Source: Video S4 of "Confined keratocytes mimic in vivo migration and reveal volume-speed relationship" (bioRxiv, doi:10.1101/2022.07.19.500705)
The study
The authors compare keratocytes (basal epidermal cells) in the wounded skin of zebrafish larvae with keratocytes isolated in culture, and use artificial ceilings to test what 2D confinement does to isolated cells.

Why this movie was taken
It follows one isolated keratocyte, from wild-type larvae 2 days post fertilization, plated on a collagen-coated coverslip in a vacuum-controlled confiner. The PDMS ceiling, coated with polyethylene glycol, starts raised (>50 µm) and is lowered gradually during the first 2 min to a height of about 3 µm. The cell is labelled with CellMask Deep Red, a membrane dye, shown in grey. Left: phase contrast, every 10 s. Right: spinning-disk confocal CellMask stacks, every 30 s; top, maximum-intensity Z-projection (view from above); bottom, XZ projection (side view), gamma-corrected so that the entire cell can be seen. The area under the phase image is blank. The printed clock runs from 0.0 to 6.5 min. Scale bar 10 µm.

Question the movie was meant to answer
Does lowering a ceiling onto an isolated, migrating keratocyte affect its shape, seen from above and from the side, and if so how and when?

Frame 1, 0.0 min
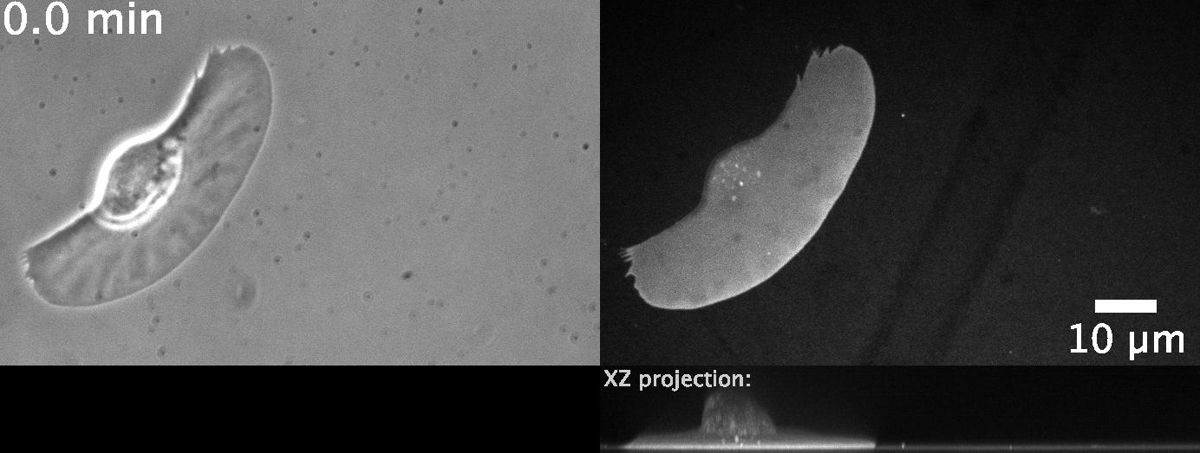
The cell is a single basal epidermal keratocyte, apparently already polarized for gliding, with its two working parts cleanly separated. A broad, thin lamellipodium curves along the front, and the rounded body carrying the nucleus and organelles sits at the concave rear. In keratocytes generally, branched actin polymerizes against the leading membrane while adhesions hold the network to the substrate. Myosin contracts the network at the rear, and membrane tension links the two edges, helping maintain the crescent shape.

Here the wings span roughly 50 µm, and the convex front is smooth, which suggests evenly balanced protrusion. Short spikes at both wing tips are probably retraction fibres where adhesions are letting go. Direction of travel, toward the convex side, is inferred from shape, since one frame cannot show movement. From the side, CellMask outlines a sheet hugging the collagen and a steep dome of cell body, perhaps 8–9 µm tall if both axes share a scale.

The ceiling is still raised, so this is the unconfined state. A gap of about 3 µm should press on the body but clear the lamellipodium, which is typically well under a micron thick. The test is where the displaced volume goes, and whether the crescent survives.

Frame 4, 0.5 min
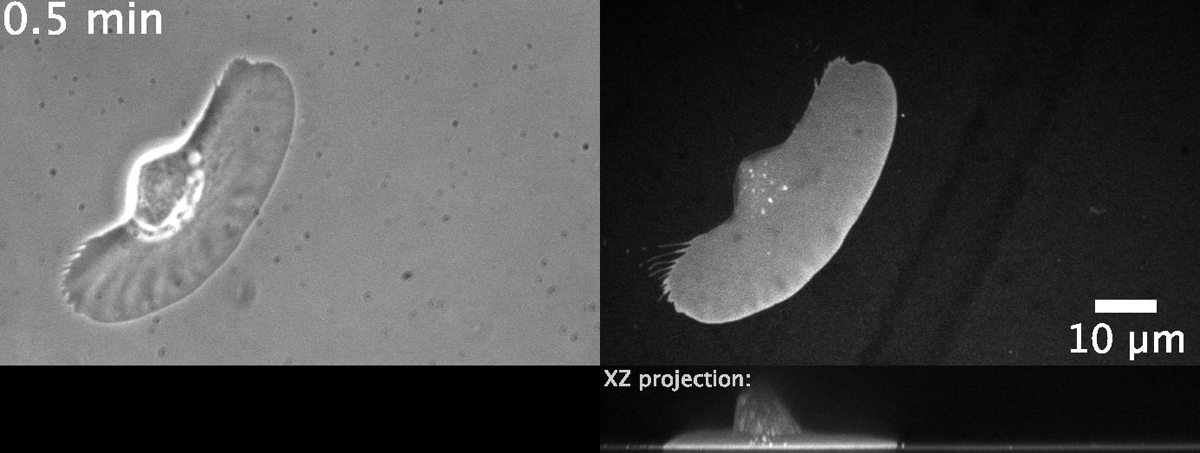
The keratocyte is gliding lamellipodium-first, confirming the direction inferred from its shape. The front advances about 4 µm in 30 s, roughly 8 µm/min, carrying the body along. The steady advance and preserved smooth crescent suggest that actin assembly in front and release behind remain broadly coordinated.

Release is less even. The lower wing tip pulls in by about 7 µm or more, fastest near the end, and CellMask reveals long membrane threads trailing from it. These support the retraction-fibre reading: rear adhesions probably held while myosin-driven contraction and forward pull drew the wing away. The other tip shows only short spikes.

The side view shows no flattening. The body remains a tall dome, narrower and more pointed than before, with its faint apex near or above its earlier height. Contraction or ordinary body motion could explain this; flow from the descending ceiling is another possibility. Either way, compression has not visibly begun, so this remains a baseline for migration.

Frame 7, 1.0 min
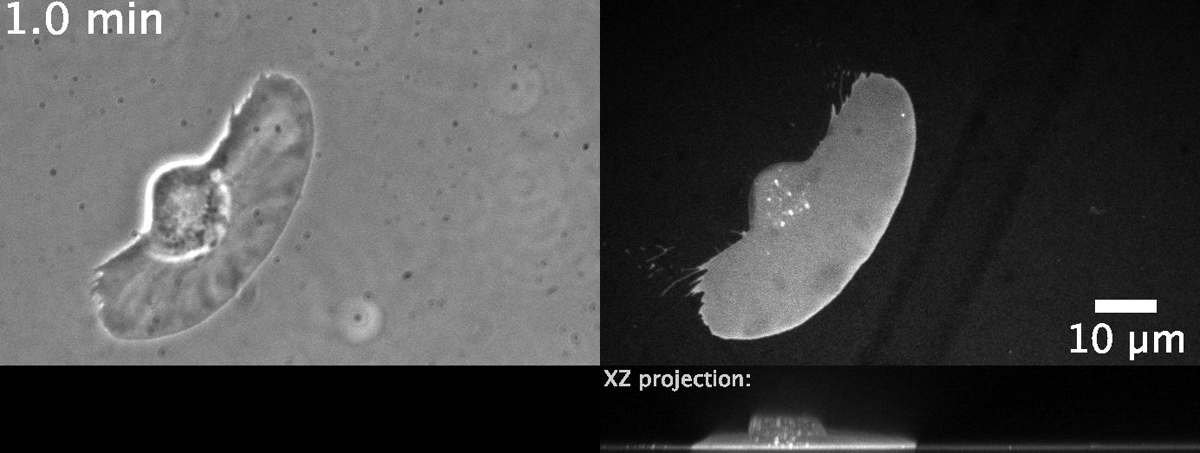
The ceiling has reached the keratocyte's body and is pressing it down. In the side view, the tapering dome of 0.5 min is now a flat-topped block about half as tall, roughly 5–6 µm if the axes share a scale, so compression is probably still incomplete. A level top points to contact with the PDMS rather than spontaneous contraction. In phase contrast, the body broadens and turns more granular mainly between 0.8 and 1.0 min, suggesting a squeeze lasting seconds. Cytoplasm and organelles probably spread sideways; the body's CellMask puncta, likely endosomes, remain clustered there.

The motile machinery keeps working. The lamellipodium again advances about 4 µm, passing over a speck on the substrate, and its smooth front and roughly 50 µm span persist. Much of the displaced volume apparently stays in the body for now. Both wings are still retracting: the lower one has left detached threads behind, and longer fibres now trail from the upper, making release less one-sided.

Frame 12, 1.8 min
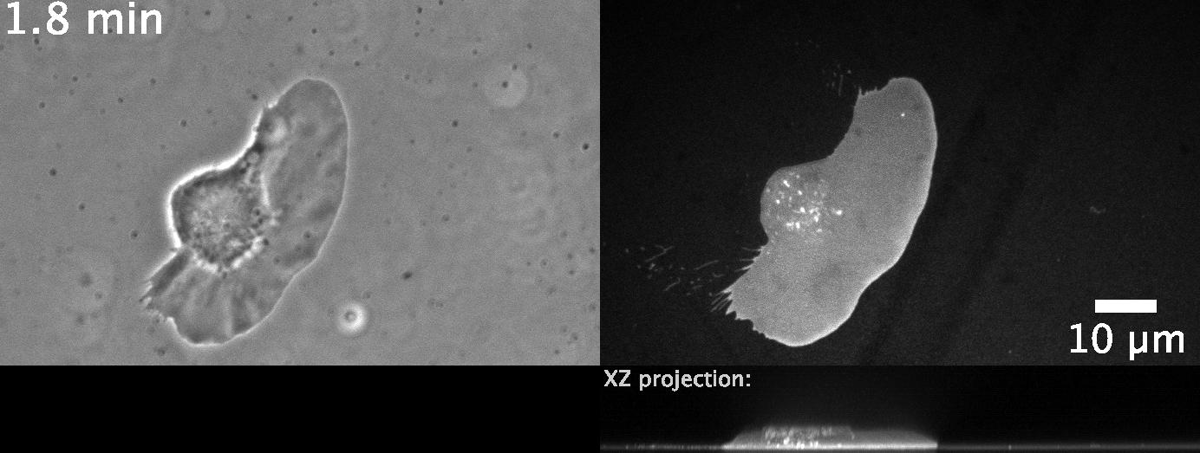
The descending PDMS squeezes the keratocyte a second time, confirming that compression was incomplete at 1.0 min. In phase contrast, the body widens abruptly between 1.2 and 1.3 min and its bright halo weakens, as expected if its sides become less steep. Out-of-focus features on the ceiling jump in the same 10 s and then hold still, so the ceiling probably reached its final height by about 1.3 min. The latest CellMask stack, from about 1.5 min, shows a plateau roughly 3.5–4 µm tall, close to the intended gap. The body is broader, and its puncta are more widely scattered, so cytoplasm and organelles have spread sideways. The sheet ahead also looks thicker from the side, suggesting that some volume is entering the lamellipodium, although axial blur makes this uncertain.

Migration persists at about 8 µm/min, near its earlier pace, but the cell begins to turn: its path swings roughly 30° toward the upper wing. The lower half is the slow side. Its front dents shallowly by 1.5 min, where protrusion lags, and its wing keeps retracting, leaving adherent threads behind and slightly shortening the span. Altered membrane tension or local actin assembly could explain the dent, as could ordinary edge fluctuation.

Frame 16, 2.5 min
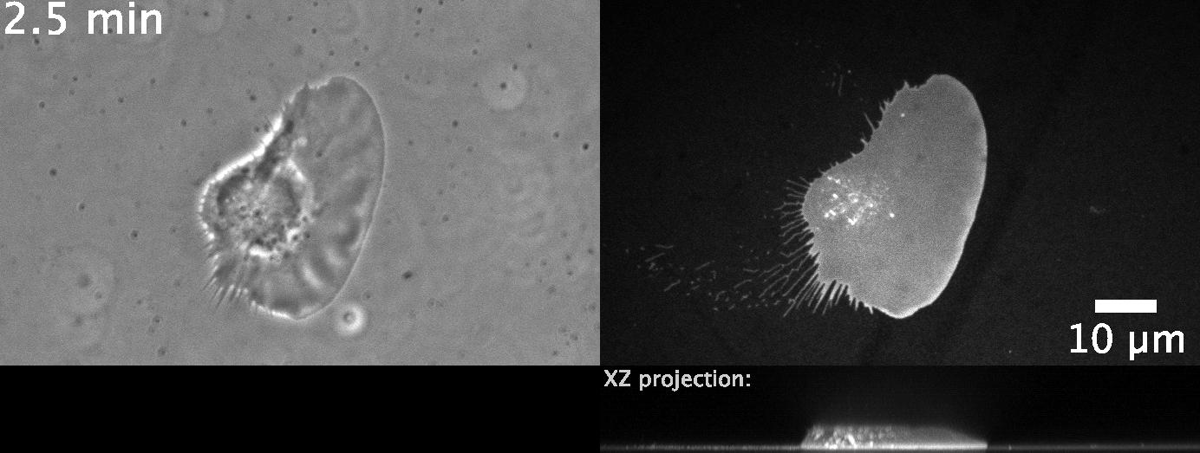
The keratocyte is losing its crescent under the lowered ceiling while its body catches up. Cell and body together move at about 10–12 µm/min, faster than earlier, while the front advances at 8–10 µm/min. The path keeps bending toward the upper wing, by another 15–20°. The lower wing retracts by roughly 10 µm, and as the notch between body and wing fills in, the cell becomes more compact, shortening side to side to about 40 µm.

The body's rear margin, smooth at 1.8 min, now trails dense retraction fibres continuous with the wing's. Probably the flattened body has gained contact and adhesion with the collagen, with the PEG-coated PDMS resisting attachment.

Body height stays near 3.5–4 µm, suggesting the ceiling has settled. Ahead of the body, CellMask now shows a thick wedge sloping toward the front, and phase contrast shows coarser bands across the lamellipodium. Both support cytoplasm entering the sheet or its top surface lifting, though axial blur still inflates thickness. The dent in the front has largely smoothed out, so the crescent is being lost mainly at the rear.

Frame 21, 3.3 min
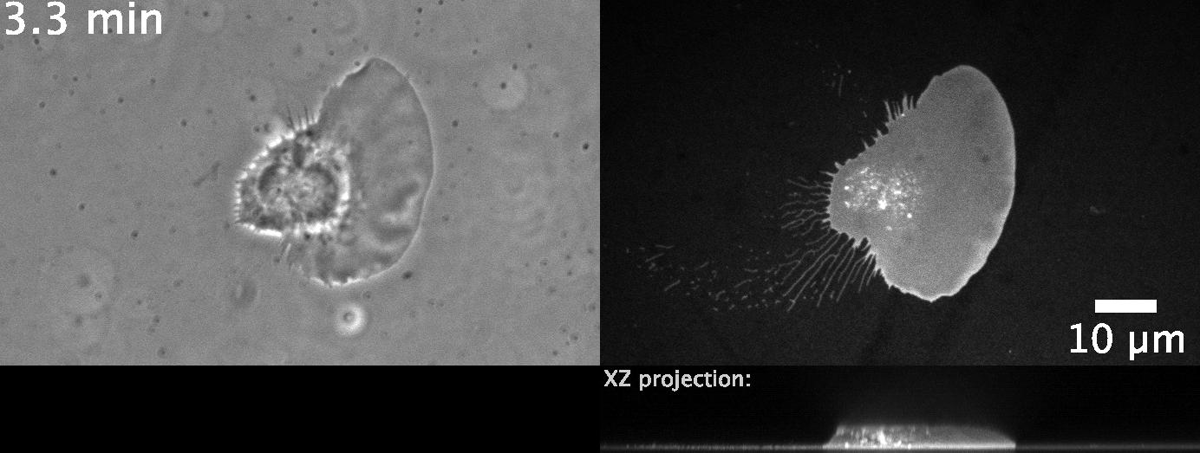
The ceiling has apparently stopped moving, and the keratocyte keeps gliding beneath it while its turn continues. Body height holds near 3.5–4 µm in the latest CellMask stack (about 3.0 min). Meanwhile the front advances roughly 7–8 µm in 0.8 min, at least as fast as before confinement, so actin-driven protrusion does not depend on a tall body.

The turn shows as a sideways drift: body and both wing tips shift toward the upper wing's side, the lower tip most. Probably the lower wing protrudes less or is pulled in more strongly. The lower front is again scalloped, so uneven protrusion recurs there.

The rear now tapers to a narrow tail, with a notch reopening beside the lower wing, making the cell more fan-shaped than crescent-shaped. It is now roughly as long, along its path, as it is wide (about 36–37 µm). Its retraction fibres lengthen as it advances, suggesting their tips stay anchored to the collagen. The thick wedge still reaches far ahead of the body, consistent with lasting redistribution of volume.

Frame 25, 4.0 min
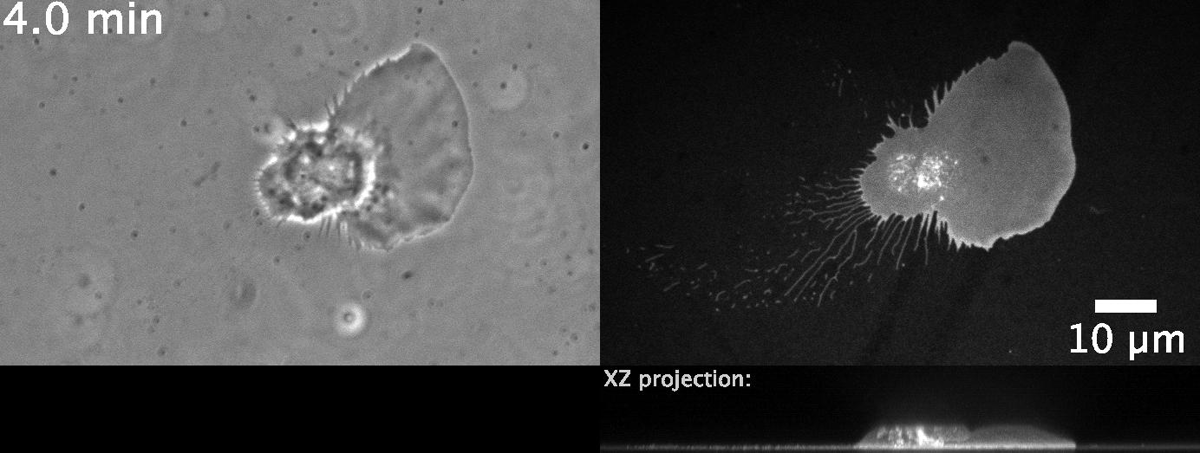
The keratocyte keeps turning toward the upper wing while its front outpaces its rear, and it is now longer than wide. The leading edge gains 6–7 µm in 0.7 min, slightly faster than before confinement, but the rear follows by only about 4 µm, so the cell stretches to roughly 39–40 µm along its path. Its lower tip is drawn in about twice as far as its upper tip shifts outward, narrowing the width across the path to about 31 µm. Unequal protrusion or retraction between the wings could drive the turn.

Body and lamellipodium now meet at a waist notched on both flanks. Retraction fibres fringe the whole rear, including the upper wing, suggesting that the rear pulls against widespread adhesions and lags. The front loses its smooth arc, becoming angular in the middle and ragged below, so protrusion is less coordinated.

Body height holds near 3.5–4 µm. From the side, a shallow dip, first clear at 3.5 min, separates the body from a rounded swelling ahead, nearly as tall, strengthening the case for displaced volume in the lamellipodium, though axial blur exaggerates its thickness. In phase contrast, a few dark granules, probably vesicles or other organelles, now sit ahead of the body's bright rim.

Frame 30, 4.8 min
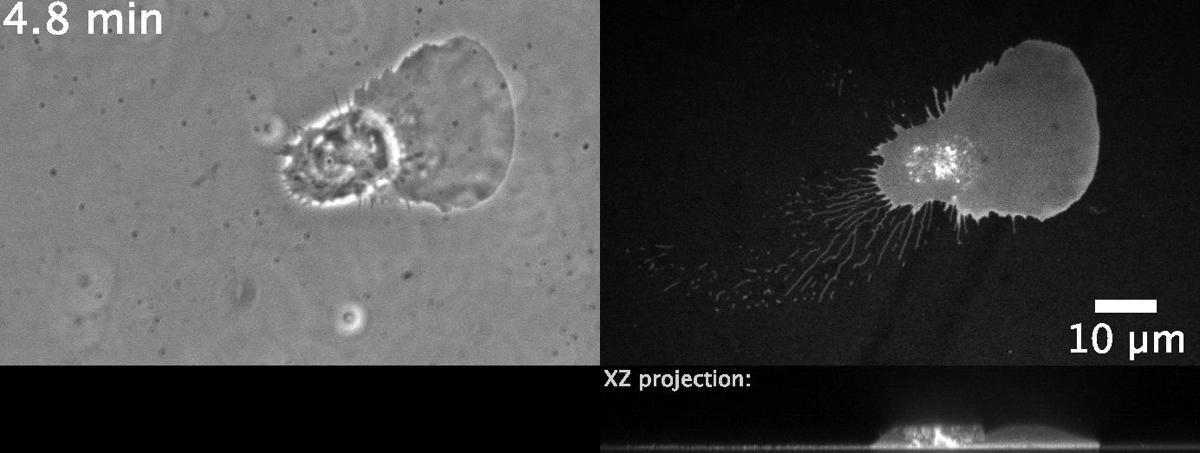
The keratocyte keeps lengthening into a fan with a tail, but it has stopped turning. Its front gains about 7 µm in 0.8 min, close to its unconfined pace, while its rear follows by only about 4–5 µm, so the cell reaches roughly 42 µm long and 30 µm wide. The lower wing is drawn in by roughly 6 µm, mostly in the first half minute, while the upper tip barely shifts. This still narrows the cell, yet its path no longer swings toward the upper wing, so retraction on one side need not steer it.

With that wing largely absorbed, the lower flank is nearly straight, and the angular front rounds into a smooth arc. The ragged protrusion at 4.0 min was therefore transient. Retraction fibres behind the tail keep their outer ends in place, consistent with anchorage to the collagen and a dragging rear.

Body height is unchanged. In the latest stack (about 4.5 min), the body ends in a sharper step beside the persistent swelling ahead, and a bright rim marks this boundary in phase contrast. Body and swelling thus remain distinct, perhaps separated by cytoskeleton, but not sealed off: granules collect ahead of the rim, and a few CellMask puncta scatter forward.

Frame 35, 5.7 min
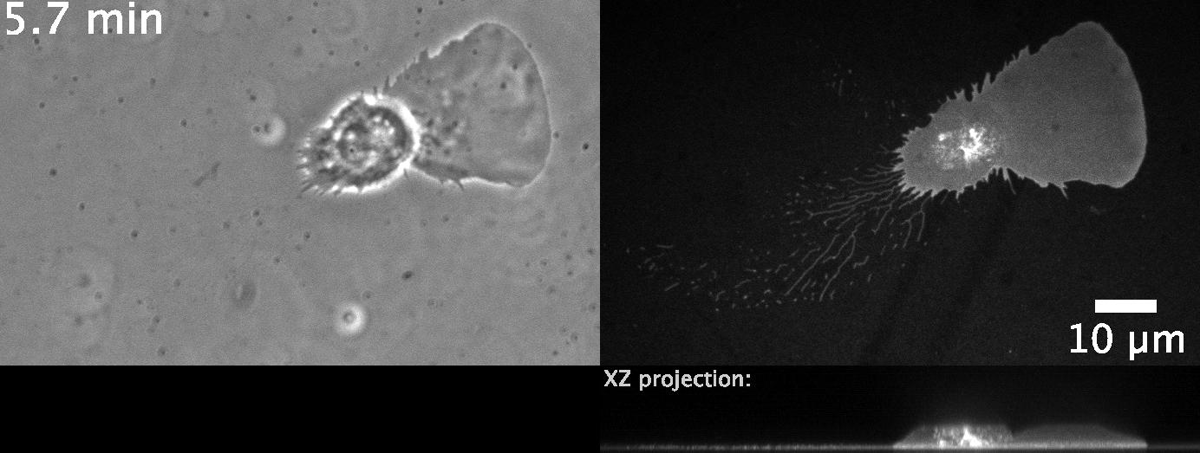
The keratocyte keeps stretching under a ceiling that no longer moves. The front advances at about 7 µm/min while the rear manages roughly half that, so between stacks the cell lengthens from about 40 to 43 µm. The lagging rear also slows the cell as a whole, to about 6–7 µm/min.

The cell travels on a nearly steady course. Its lower flank moves inward by about 3–4 µm and its upper tip pushes outward by 2–3 µm, as expected for a cell gliding obliquely in the direction it has already taken. The lower flank becomes concave again where lamellipodium meets body, and the front becomes more triangular. Short fibres fringe both flanks, and one long fibre beside the body disappears by the 5.5 min stack, so some anchors release or fibres snap while others hold the tail.

From the side, body height holds near 4 µm. The swelling ahead is now a broad plateau almost as high, reaching closer to the front. Displaced cytoplasm has probably spread forward until the PDMS limits it too, though axial blur leaves contact unproven. The body's CellMask puncta still cluster behind a shallow dip, but phase-dark granules persist ahead of it, so the segregation of organelles is only partial.

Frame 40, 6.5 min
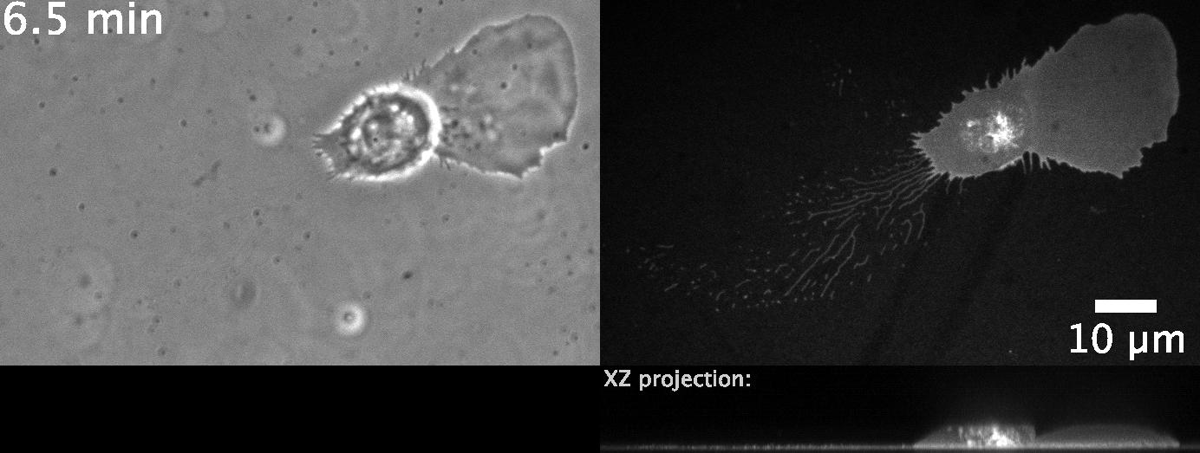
The keratocyte keeps elongating, but protrusion fails at one corner of its front. Most of the leading edge still gains 5–7 µm in 0.8 min, much as in the previous interval. From about 6.0 min, however, its lower end becomes indented and then scalloped, and the lower corner stops advancing while the rest pushes ahead. Actin assembly or adhesion is probably failing locally there; similar raggedness at 4.0 min recovered, so this may be transient. The imbalance has not yet clearly bent the cell's path.

The rear follows by about 3–4 µm and narrows to a pointed tail, its threads still fixed to the collagen. Between stacks the cell lengthens from about 43 to 47 µm and narrows to about 26 µm.

Body height stays near 4 µm, with a sharp step before the swollen sheet. Overall, flattening precedes the gradual change from crescent to elongated fan, and both persist to the end. The cell also ends with a footprint more than a tenth smaller than just after the squeeze, so it was not simply pressed into a larger area. Confinement plausibly drives the reshaping, but one cell that turned meanwhile cannot exclude spontaneous change.

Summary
A keratocyte glides by coupling actin-driven protrusion at its lamellipodium to contraction and adhesion release at its rear (known from other work). This cell began as a crescent about 50 µm wide with a domed body about 9 µm tall, and it was already moving at 0.5 min. The ceiling pressed the body to about 5–6 µm by 1.0 min and about 4 µm by 1.5 min, where it stayed. Cytoplasm probably moved forward: the sheet ahead of the body looked thicker by 1.5 min, formed a thick wedge by 2.5 min and became a distinct swelling by 3.5–4.0 min. Most of the front kept advancing at roughly 7–10 µm/min to the end, although its lower corner stalled after 6.0 min. From about 3 min the rear followed more slowly, still tethered by retraction fibres, so the whole cell slowed to about 5–6 µm/min. The lower wing was drawn in, and between about 1.0 and 4.0 min the cell turned toward its upper wing; after that its course was nearly steady. The crescent became a fan by 3.3 min, was longer than wide by 4.0 min, and measured about 47 by 26 µm at 6.5 min.

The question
Yes: the cell's shape changes in both views, but at different times. From the side, the body flattens between 0.5 and 1.0 min and nears its final height by 1.5 min, while the sheet ahead thickens and stays thick (1.8, 3.3 and 4.8 min frames). From above, the crescent largely survives the first squeeze (1.0 min). It is then lost gradually, giving a fan (3.3 min) and an elongated, tailed cell (4.0 to 6.5 min). The movie clearly answers what changes and when. Alone it only partly answers cause: ceiling contact explains the flattening, but one cell that also turned cannot prove that confinement caused the elongation. Two companion movies of the study strengthen the link. An unconfined isolated cell keeps its crescent and dome through 2.7 min, and a cell under agarose changes the other way, from a narrow shape to a crescent within about a minute or two, as it enters a less confined area beside a bead.

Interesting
1. The lamellipodium swells, yet stays distinct from the body. The side profile is almost continuous at 3.3 min, but a sharp step divides them at 4.8 and 6.5 min. Most CellMask puncta stay behind it, while phase-dark granules collect just ahead from 4.0 min, so any barrier leaks. An actomyosin or nuclear constriction is one guess. Another is an active change of the sheet: in fish keratocytes that slow down, the lamellipodium swells in front, thins beside the body and excludes 30 nm particles there [PMC10449835], although that swelling is only about half a micron. Swelling is fairly certain here; the barrier is a guess. Image F-actin, myosin and a cytosolic volume marker, with and without blebbistatin.

2. The rear drags while the front keeps pace. Fibres spread around the flattened body, perhaps because it gains adhesive contact with collagen. The lag is clear, its cause moderately likely. Use interference reflection microscopy, label paxillin, or vary collagen density.

3. Reshaping outlasts compression by minutes, and the cell's footprint, after a slight rise by 1.5 min, shrinks by more than a tenth. This suggests slow cytoskeletal or adhesion remodelling, or altered membrane tension, rather than passive squeezing alone. Other confined cells respond in two phases, passive compression and then raised contractility [PMC13645677]. Confidence is moderate, since the spontaneous component of the turn is unknown. Raise the ceiling on the same cell to test reversal, measure tension with Flipper-TR, and compare many confined and unconfined cells.

